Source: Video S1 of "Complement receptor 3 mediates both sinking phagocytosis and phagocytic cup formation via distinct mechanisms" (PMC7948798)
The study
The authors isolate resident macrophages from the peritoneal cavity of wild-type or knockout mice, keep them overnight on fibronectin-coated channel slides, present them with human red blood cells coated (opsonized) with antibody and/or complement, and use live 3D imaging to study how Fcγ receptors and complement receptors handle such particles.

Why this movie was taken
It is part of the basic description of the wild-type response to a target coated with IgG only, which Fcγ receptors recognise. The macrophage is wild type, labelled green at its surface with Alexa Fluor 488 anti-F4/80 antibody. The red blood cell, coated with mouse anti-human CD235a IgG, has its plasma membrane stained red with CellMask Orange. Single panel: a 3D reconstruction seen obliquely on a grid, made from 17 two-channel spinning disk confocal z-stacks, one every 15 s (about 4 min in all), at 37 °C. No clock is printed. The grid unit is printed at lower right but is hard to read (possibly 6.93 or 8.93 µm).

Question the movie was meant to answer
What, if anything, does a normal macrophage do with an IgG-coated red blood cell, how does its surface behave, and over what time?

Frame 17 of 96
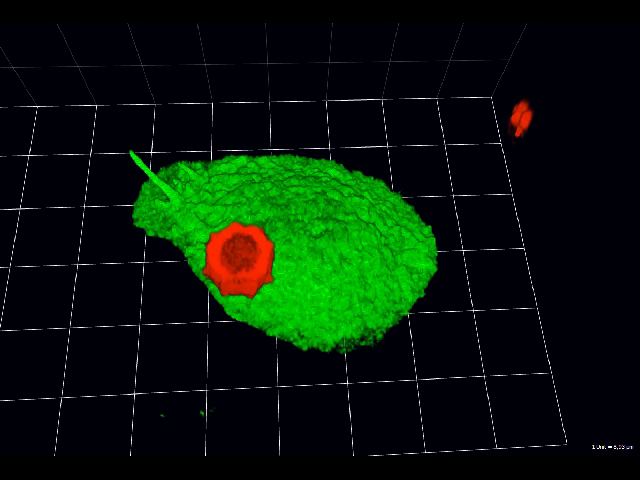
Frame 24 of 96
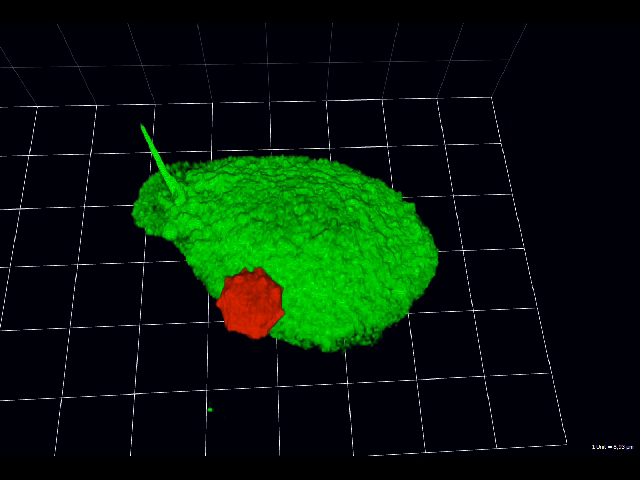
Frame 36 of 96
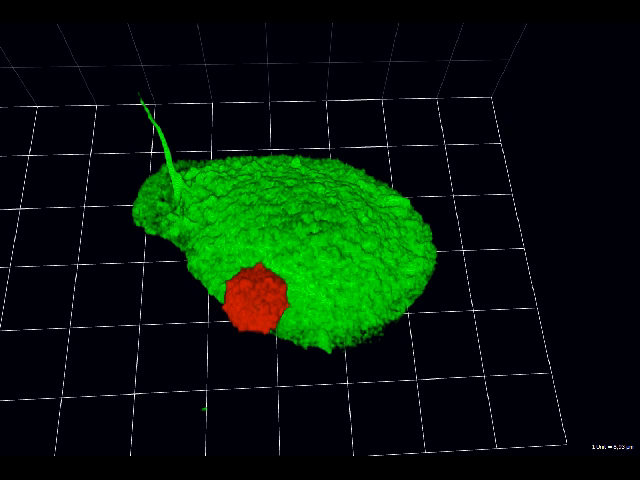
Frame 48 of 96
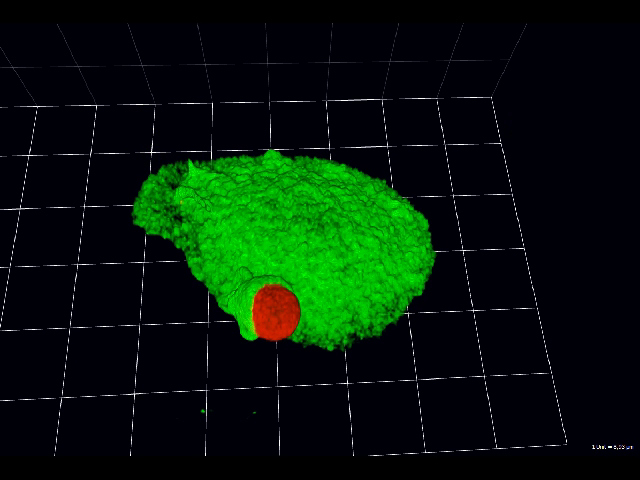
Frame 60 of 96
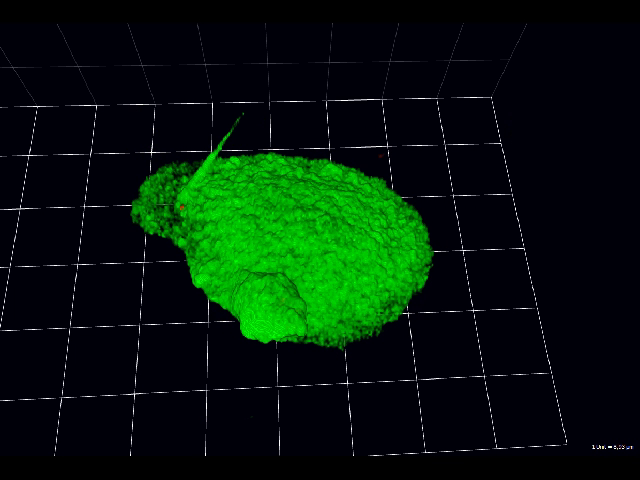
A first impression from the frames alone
The red cell changes from a knobbly echinocyte to a smooth sphere in the same step that the cup starts, while almost all of it is still bare. Seen: the target keeps its knobs from first appearance through frame 36, about 45 s after settling. By frame 44 it is smooth and round and has shifted sideways, although F4/80 membrane covers only a thin crescent on one side. Known: Fcγ-driven cups deform soft red cells. Inference: knobs vanish even on the uncovered face, so local draping cannot have flattened them. Either the hidden underside is already strongly pulled, raising tension over the whole red cell membrane, or the red cell swelled or changed its cortex. The rounding could be an optical readout of the first strong grip, possibly earlier than the visible cup.

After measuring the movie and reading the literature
Spiky red cells turn smooth as engulfment starts
In all four filmed cases where a normal macrophage began to engulf a spiky antibody-coated red blood cell, the spikes vanished even from its uncovered surface within about 15–30 seconds of the first visible wrapping; the cause, possibly stretching of the red cell's membrane, was not tested.

What was not tested comes first: nobody measured tension, actin or red cell volume here, and there is no inert-surface control. The result is a timing link, not a mechanism.

The link is real. The red cell that lands on this macrophage is crenated. It keeps its knobs for several stacks, then appears smooth in the stack where a green crescent first shows. Stacks are held about six frames, so this is one 15 s step; the knob index falls from 0.052 to 0.014 with unchanged brightness.

It was seen in four of four captured cup onsets: S1, S2 and two cells in S6. In S2 a cell probed for minutes stays knobbly; when a small cup forms the far side smooths, and a stack later the bare part is nearly circular (residual 4-5 px falling to 1 px). In S6 two touching cells smooth one after the other, each with its own cup. S4 and S5 begin too late. All four were CellMask-stained crenated cells; pHrodo-loaded IgG cells in Fig 10 are smooth before being eaten, so the claim does not extend to them.

The controls are mostly, not wholly, clean. Two S6 bystanders and one in S4 stay knobbly, but a third S6 bystander drops from 0.063 to about 0.04. On Syk-knockout macrophages, which form no cups, two of three touching cells stay knobbly; the third flattens against its macrophage and smooths over minutes, to 0.04-0.07. Knob loss is therefore not specific to Syk-driven cups, and complement-coated cells smooth while sinking too.

My preferred account, about 60%, is that adhesion and pulling consume slack membrane and tension the whole cell. The outline falls to valley level, exposed parts become caps or cones, and a crude S2 estimate shows no volume gain. Even the Syk-knockout exception fits, since its contact is wide. Swelling remains the main rival, about 20%: Fig S1D shows that complement-attacked red cells become smooth rounds.

Two parts of the first reading fail or need narrowing. Rounding does not precede the visible cup: three onsets show a cup edge with knobs remaining, the fourth is simultaneous. "Almost all bare" applies to the visible face; side views show contact label at the base already.

The paper's figures contain the change, clearest in Fig 11A, but the passages I read do not mention it. The nearest opened paper shows early pulling and squeezing of soft IgG beads; what is left as new is knob loss over exposed membrane timed to cup onset. It is a modest new case of a known kind.

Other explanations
1) Swelling or ion leak triggered by the grip (about 20%). For: Fig S1D shows IgG-coated cells in complement-active serum as smooth rounds, some still calcein-filled, while unopsonized ones stay crenated, so swelling can do this. Against: medium here has heat-inactivated serum; S1 outline shrinks and S2 shows no volume gain in a crude estimate; targets stay deformable, pear- or bulb-shaped. Not excluded; a cytosolic dye or volume measurement is missing.
2) Adhesion alone, without Syk-driven cup force (about 12%). For: 1 of 3 touching S7 cells smooths slowly, over minutes, with a flattened contact. Against: 2 of 3 do not: lower cell 0.070-0.097 for 40 stacks, upper cell 0.070-0.083 until it merges with another. S1 and S2 were touched for about 45 s and minutes before changing.
3) Spontaneous rounding from light, medium or dye (about 5%). For: S6 left bystander 0.063 to about 0.04; one smooth free cell in S5. Against: two other S6 bystanders stay at 0.064-0.081, and the S4 bystander at 0.062-0.076.
4) Hidden coverage and draping (about 2%). Cannot flatten the visible bare face.
5) Rendering artefact (about 1%). Knobby neighbours in the same stacks; S2 is an extended-focus image.

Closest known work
Nearest opened: PMC8585483 (keyword passages): Fc receptor cups squeeze soft IgG gel beads, with pulling at the base early; cites macrophages deforming red cells. Same: early force deforms a soft target. Left as new: loss of pre-existing knobs over still-exposed membrane, timed to within 1-2 stacks of cup onset.
PMC11838726 (opened, keyword passages; preprint): raising target tension by pipette switches macrophages from nibbling to engulfing. Differs: tension imposed, not generated by the cup.
PMC8191298 (opened, keyword passages): commentary on the source paper; squeezing and hourglass shapes, no knob loss in the passages returned.
PMC10113305 (abstract only): induced echinocytosis reduces malaria parasite attachment and red cell deformation.
PMC12869388 (abstract only): model of engulfing soft targets.
A red-cell shape and rigidity study recalled from memory was not returned by search and remains unchecked.

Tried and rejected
Repeated frames, brightness step and rotation checked.
Whole-outline knob index in S2 after onset rejected: pear shape and green overlap inflate it (0.059-0.072); replaced by free-arc circle residual.
S6 shading SD inconsistent, not relied on.
"Rounding before the visible cup" not supported: cup edge seen with knobs remaining in 3 of 4 onsets, same step in the fourth.
My own earlier claims narrowed: "touched cells stay spiky" is 2 of 3, not all, in S7; "Syk-dependent" and "readout of grip as opposed to binding" dropped.
S2 volume estimate is crude: silhouette, threshold and unseen depth; whole-track pre-onset revolution values of 171-231 fL treat a disc as a round body and are not comparable.

